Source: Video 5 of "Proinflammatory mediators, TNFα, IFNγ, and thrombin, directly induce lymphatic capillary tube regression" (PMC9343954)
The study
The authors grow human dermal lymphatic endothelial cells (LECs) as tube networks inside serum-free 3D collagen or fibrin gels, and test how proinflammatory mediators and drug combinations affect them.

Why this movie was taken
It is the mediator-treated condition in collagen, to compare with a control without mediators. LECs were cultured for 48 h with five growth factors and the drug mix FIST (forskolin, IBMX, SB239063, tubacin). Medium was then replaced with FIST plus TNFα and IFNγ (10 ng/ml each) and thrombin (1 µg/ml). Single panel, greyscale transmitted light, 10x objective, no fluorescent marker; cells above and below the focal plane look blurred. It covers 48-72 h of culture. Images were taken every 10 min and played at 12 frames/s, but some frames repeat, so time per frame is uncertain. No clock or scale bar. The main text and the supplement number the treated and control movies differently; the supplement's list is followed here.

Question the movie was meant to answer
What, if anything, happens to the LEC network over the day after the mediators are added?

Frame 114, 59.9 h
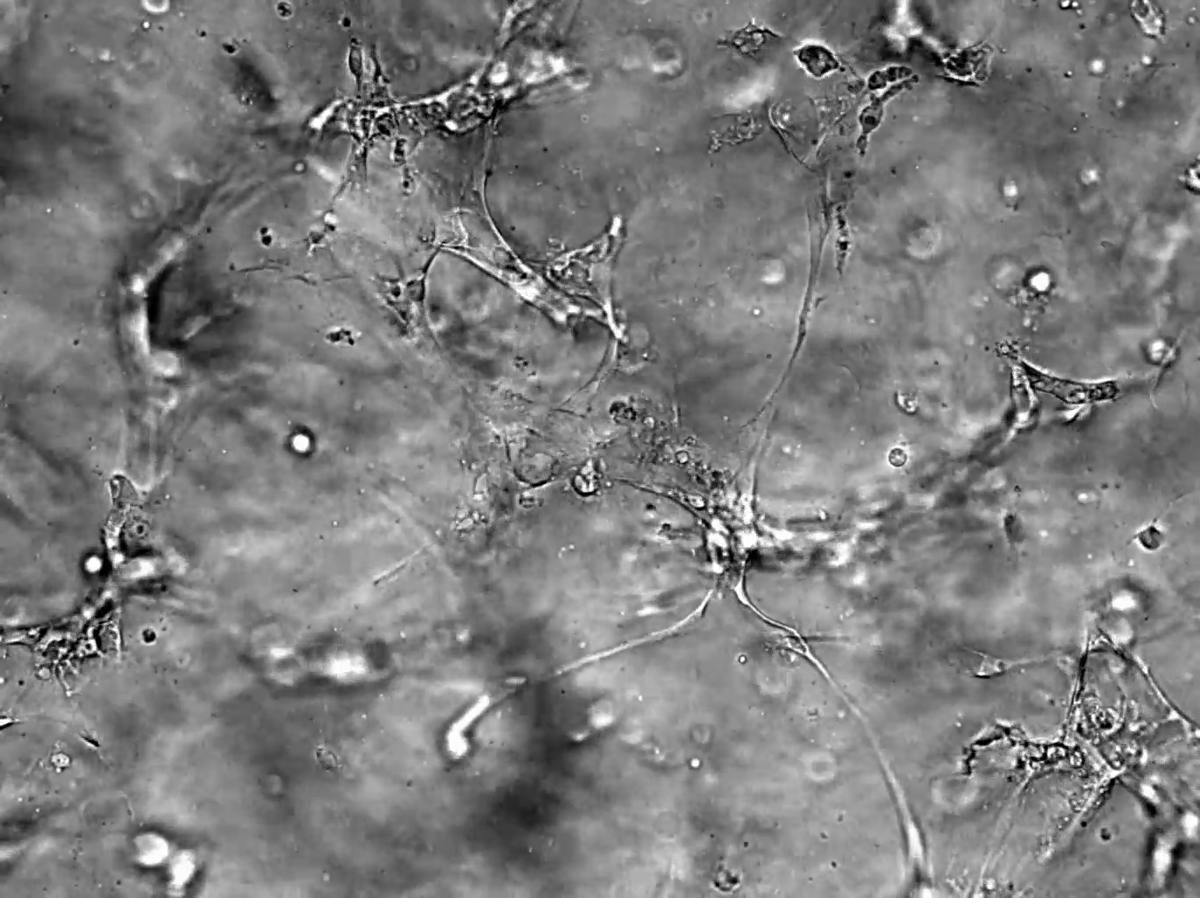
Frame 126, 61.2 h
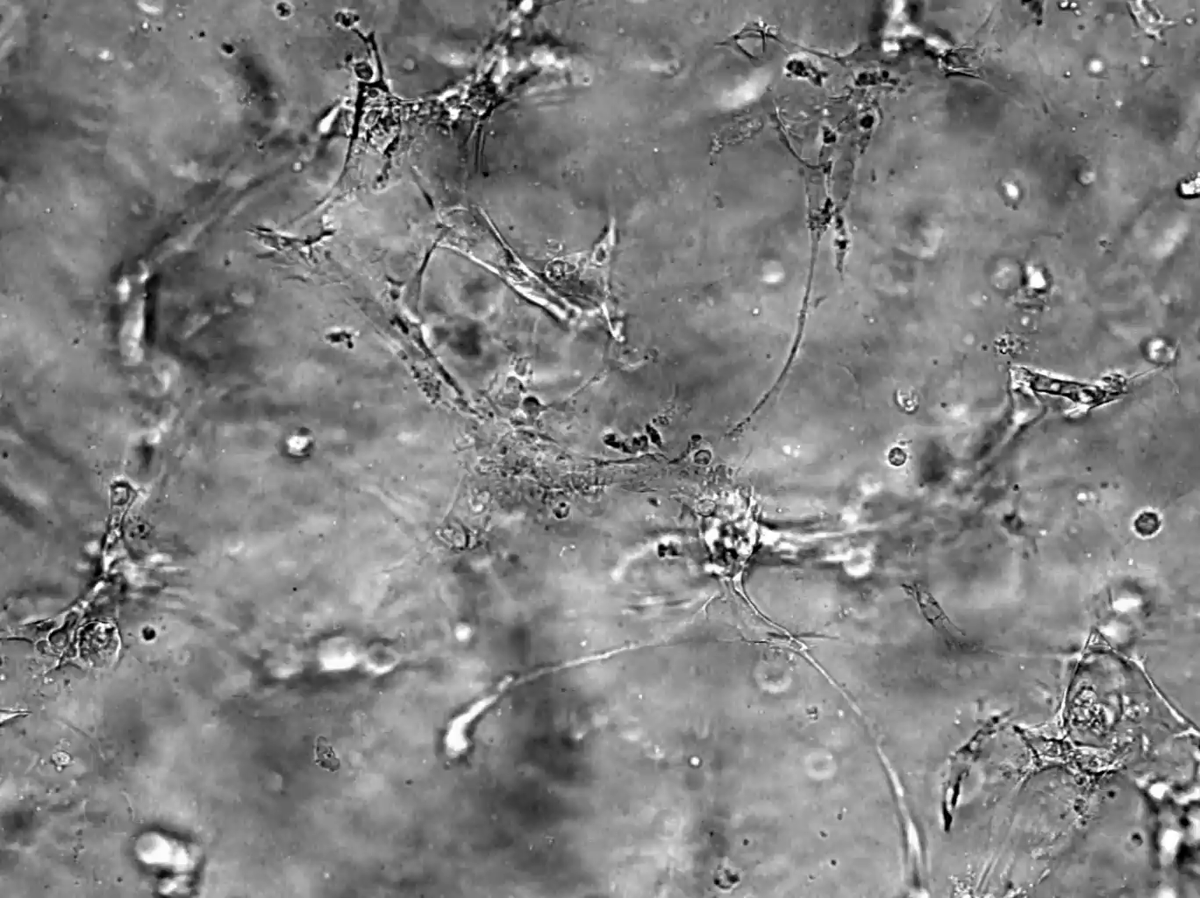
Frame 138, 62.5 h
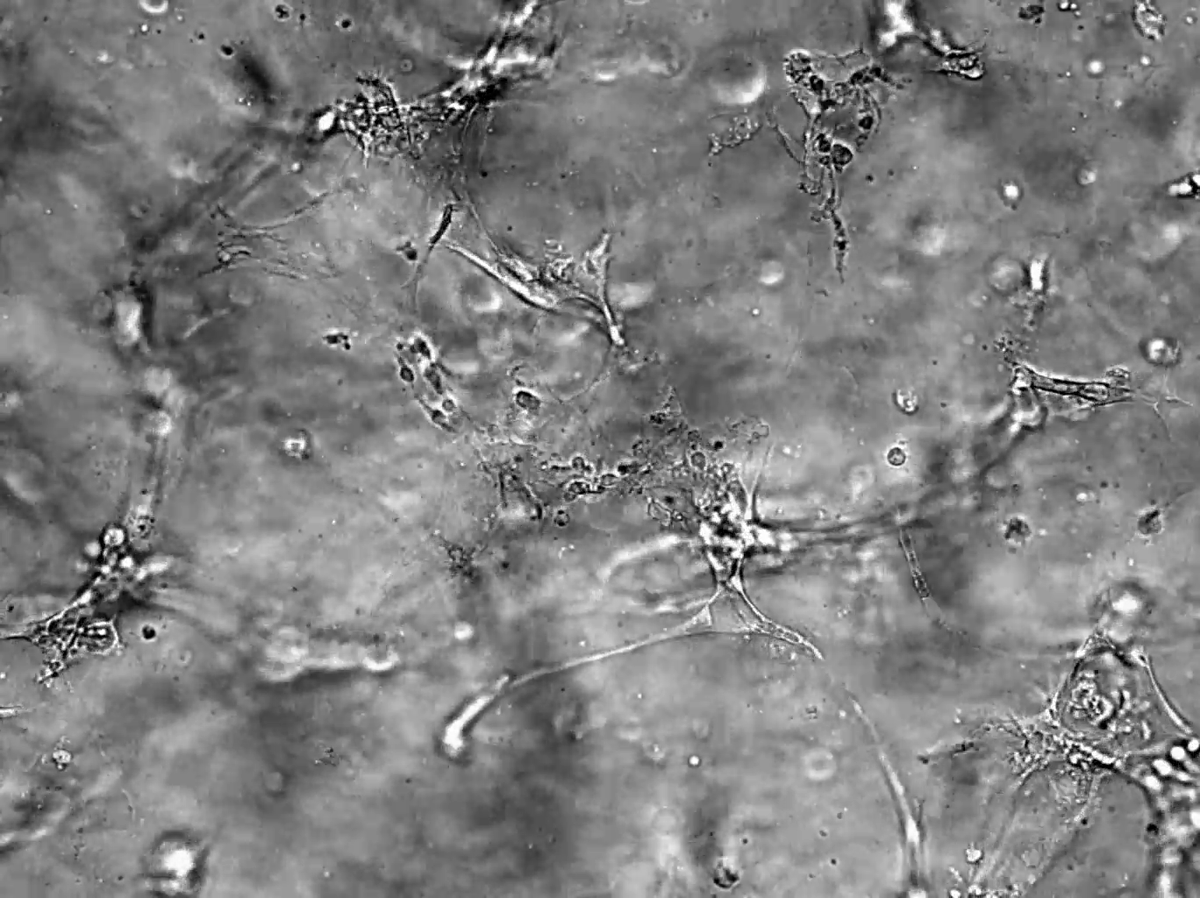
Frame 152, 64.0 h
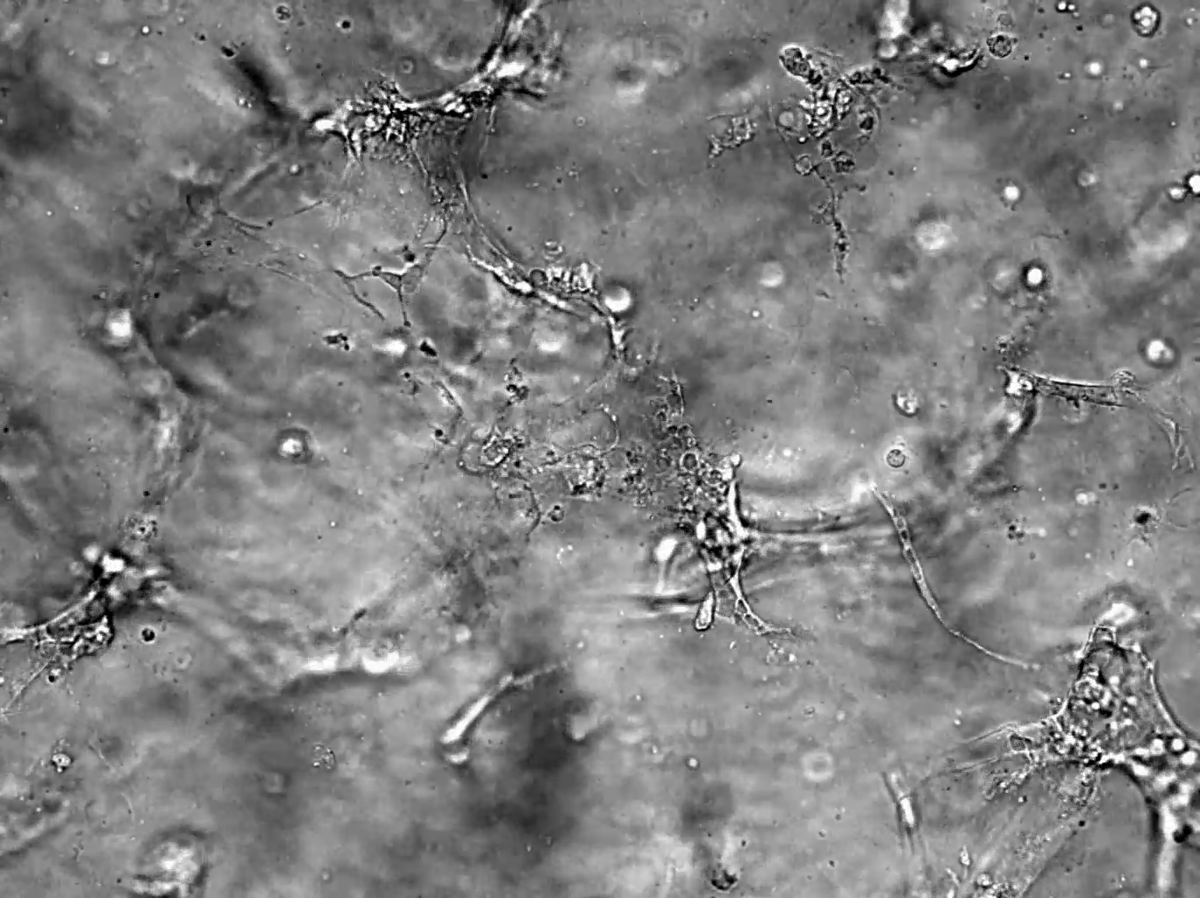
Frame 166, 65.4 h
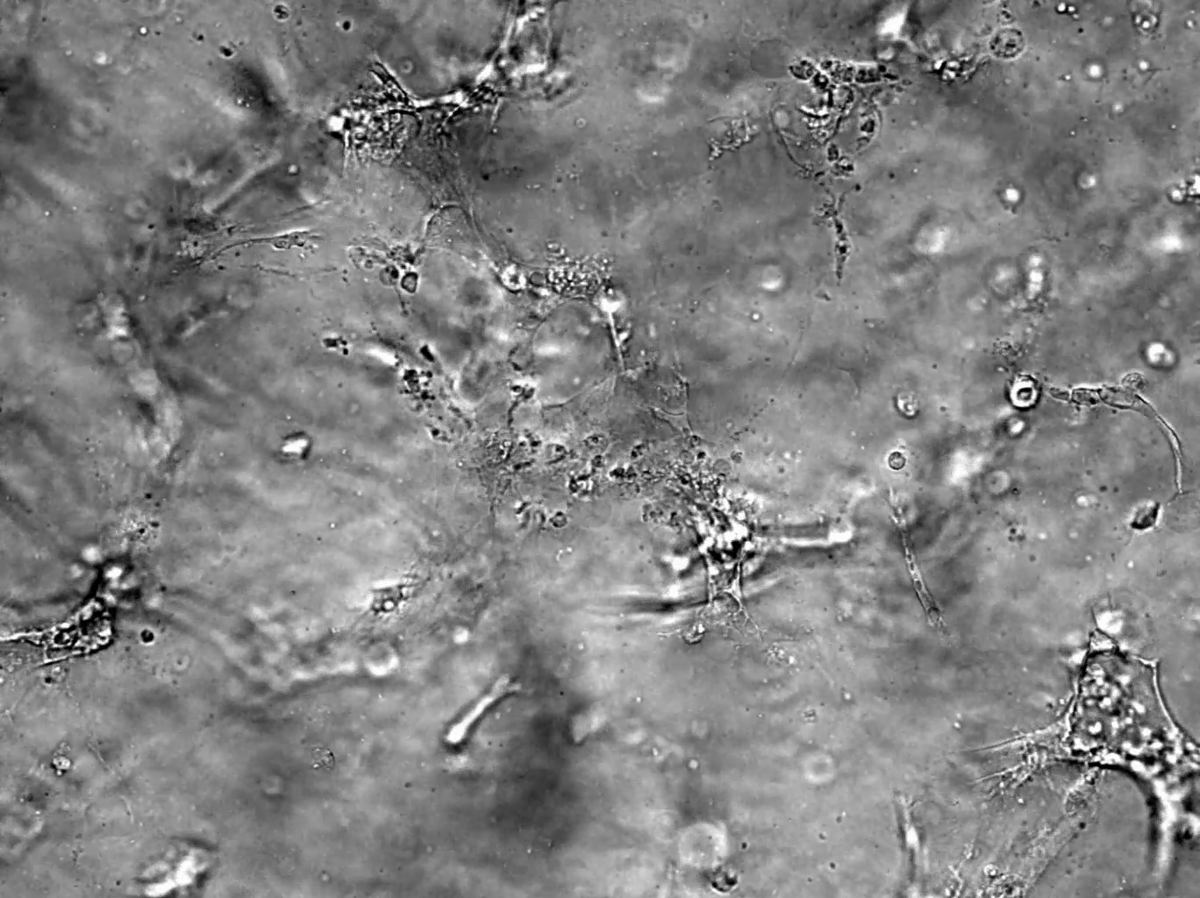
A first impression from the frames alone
A second, clustered wave of link failure about 14 h after mediators are added. Seen: from the notes' times, several separate links fail within about an hour (62.1-63.1 h). These are the strap, the hub's long lower-right process, the recent strand toward the lobe, the upper-left cord's descending arm and the hub-to-bright-cell link. This follows roughly 9 h in which losses were partly offset by new links. The course therefore looks two-phase: fast retraction in the first 1-2 h, an exchange of links, then a sharp loss. Known: thrombin contraction is fast, while TNFα/IFNγ programmes need hours. Inference: the second wave could be a cytokine-dependent threshold. It could also be a mechanical cascade, because three of the five links end on the hub. It is one field, and the links were not counted blind.

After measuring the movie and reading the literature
Network links broke in a late cluster
In one treated field, three of five named links of a lymphatic cell network broke within about an hour, 14 to 15 hours after inflammatory factors were added, two of them next to cells that were bubbling and crumbling; whether this is a real second wave cannot be told from a single field.

A second, treatment-specific wave of link failure is not established: there is one field of this treatment, and no movie separates the mediators. The first reader's cluster itself is partly real.

Three of five named links break cleanly within about an hour, 14-15 h after TNFα, IFNγ and thrombin. The hub's lower-right process gaps at frame 135, the strap is gone by 138, and the bright-cell link beads at 141 and is broken by 143. Of the other two, the upper-left cord withdraws partly earlier and partly gradually, and the strand toward the lobe is extending rather than failing, shortening only by 158.

I scored lasting loss of long ridges over the whole movie. Hours 62-64 are the highest, 942 and 1026 px against at most 756 in any other hour, and unlikely under uniform timing (p=0.0065 for one-hour length). Several results weaken this. Of the ten largest of 23 losses there, only two are clean link breaks; three are retractions, three are blurred or edge objects, two are moving or fading fibres. An image step at frame 144 supplies about 400 px, though the named breaks precede it. A texture measure sees almost nothing.

Other movies do not repeat it. The untreated collagen movie also clusters by the same statistic, at 63.5-65.5 h, but none of its ten largest events shows beading or fragmentation, and most look like movement, blur or edge loss. So the statistic is non-specific; it does not show that control links snap alike. Treated fibrin peaks at 58-59 h, not significantly; the FISTSB-rescued movie has no peak. The claimed fast first phase gave no measured peak, with the first 50 minutes unscored.

What is seen at the breaks favours local cell degeneration. Two of three have fragmenting material at an end: beaded, blebbing cells at the strap's top and a bleb on the bright-cell link. The third has none. One unattached cell crumbles at the same time, which a hub cascade would not explain. Death as the cause is inference; the grain count did not support it, though that measure failed where fragmentation is obvious.

The paper reports regression, its 24 h extent and falling procaspase 3, with all seven figures lacking link-loss timing. Delayed killing by TNFα with IFNγ is described in gut epithelium. What remains new is the timing of three breaks in one field; replicate fields with a caspase reporter would be the test.

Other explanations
1. True delayed second wave set by a cytokine threshold (about 20%). For: highest loss in the movie, peak survives settings; no peak in FISTSB movie. Against: one field; the fibrin peak is earlier and not significant; the same statistic also fires in the untreated movie; no single-mediator movies. 2. Mechanical cascade from the hub (about 8%). For: 2 of 3 clean breaks end on the hub. Against: breaks are 10-60 min apart, the lower-right gap is mid-process, the strap clears first at its far end, and an unattached cell crumbles at the same time. 3. Focus or detection artefact as main cause of the measured peak (about 12%). For: 3 of 10 inspected events are blurred or edge objects, and the frame-144 step adds about 400 px. Against: the three named breaks come before that step with neighbours sharp, and drift is negligible.

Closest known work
PMC9343954 (opened): same experiment; reports regression within 24 h and falling procaspase 3. Left as new: only the timing of three breaks in one field. PMC8459343 (opened, keyword passage only): TNFα with IFNγ kills intestinal epithelial cells, described as delayed killing; other cell type, no network. PMC6109523 (abstract in search only): the same pair induces apoptosis in osteoblasts. Koller et al. 2020 (blood capillary regression, cited by the source) was searched for and not found, so its kinetics are unchecked.

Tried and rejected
Texture-loss curve: dominated by the frame-31 shift and weak on thin links. Grain count as a death index: flat at 60-63 h and failed its positive control in fibrin. A structure-tensor run returned no output. Shuffle p-value as proof: rejected, because the untreated movie passes too. My earlier wording that the control 'clusters as strongly' was narrowed after inspection: its events are mostly not clean breaks. A repeat in fibrin was dropped from the novel reading because its peak is not significant.

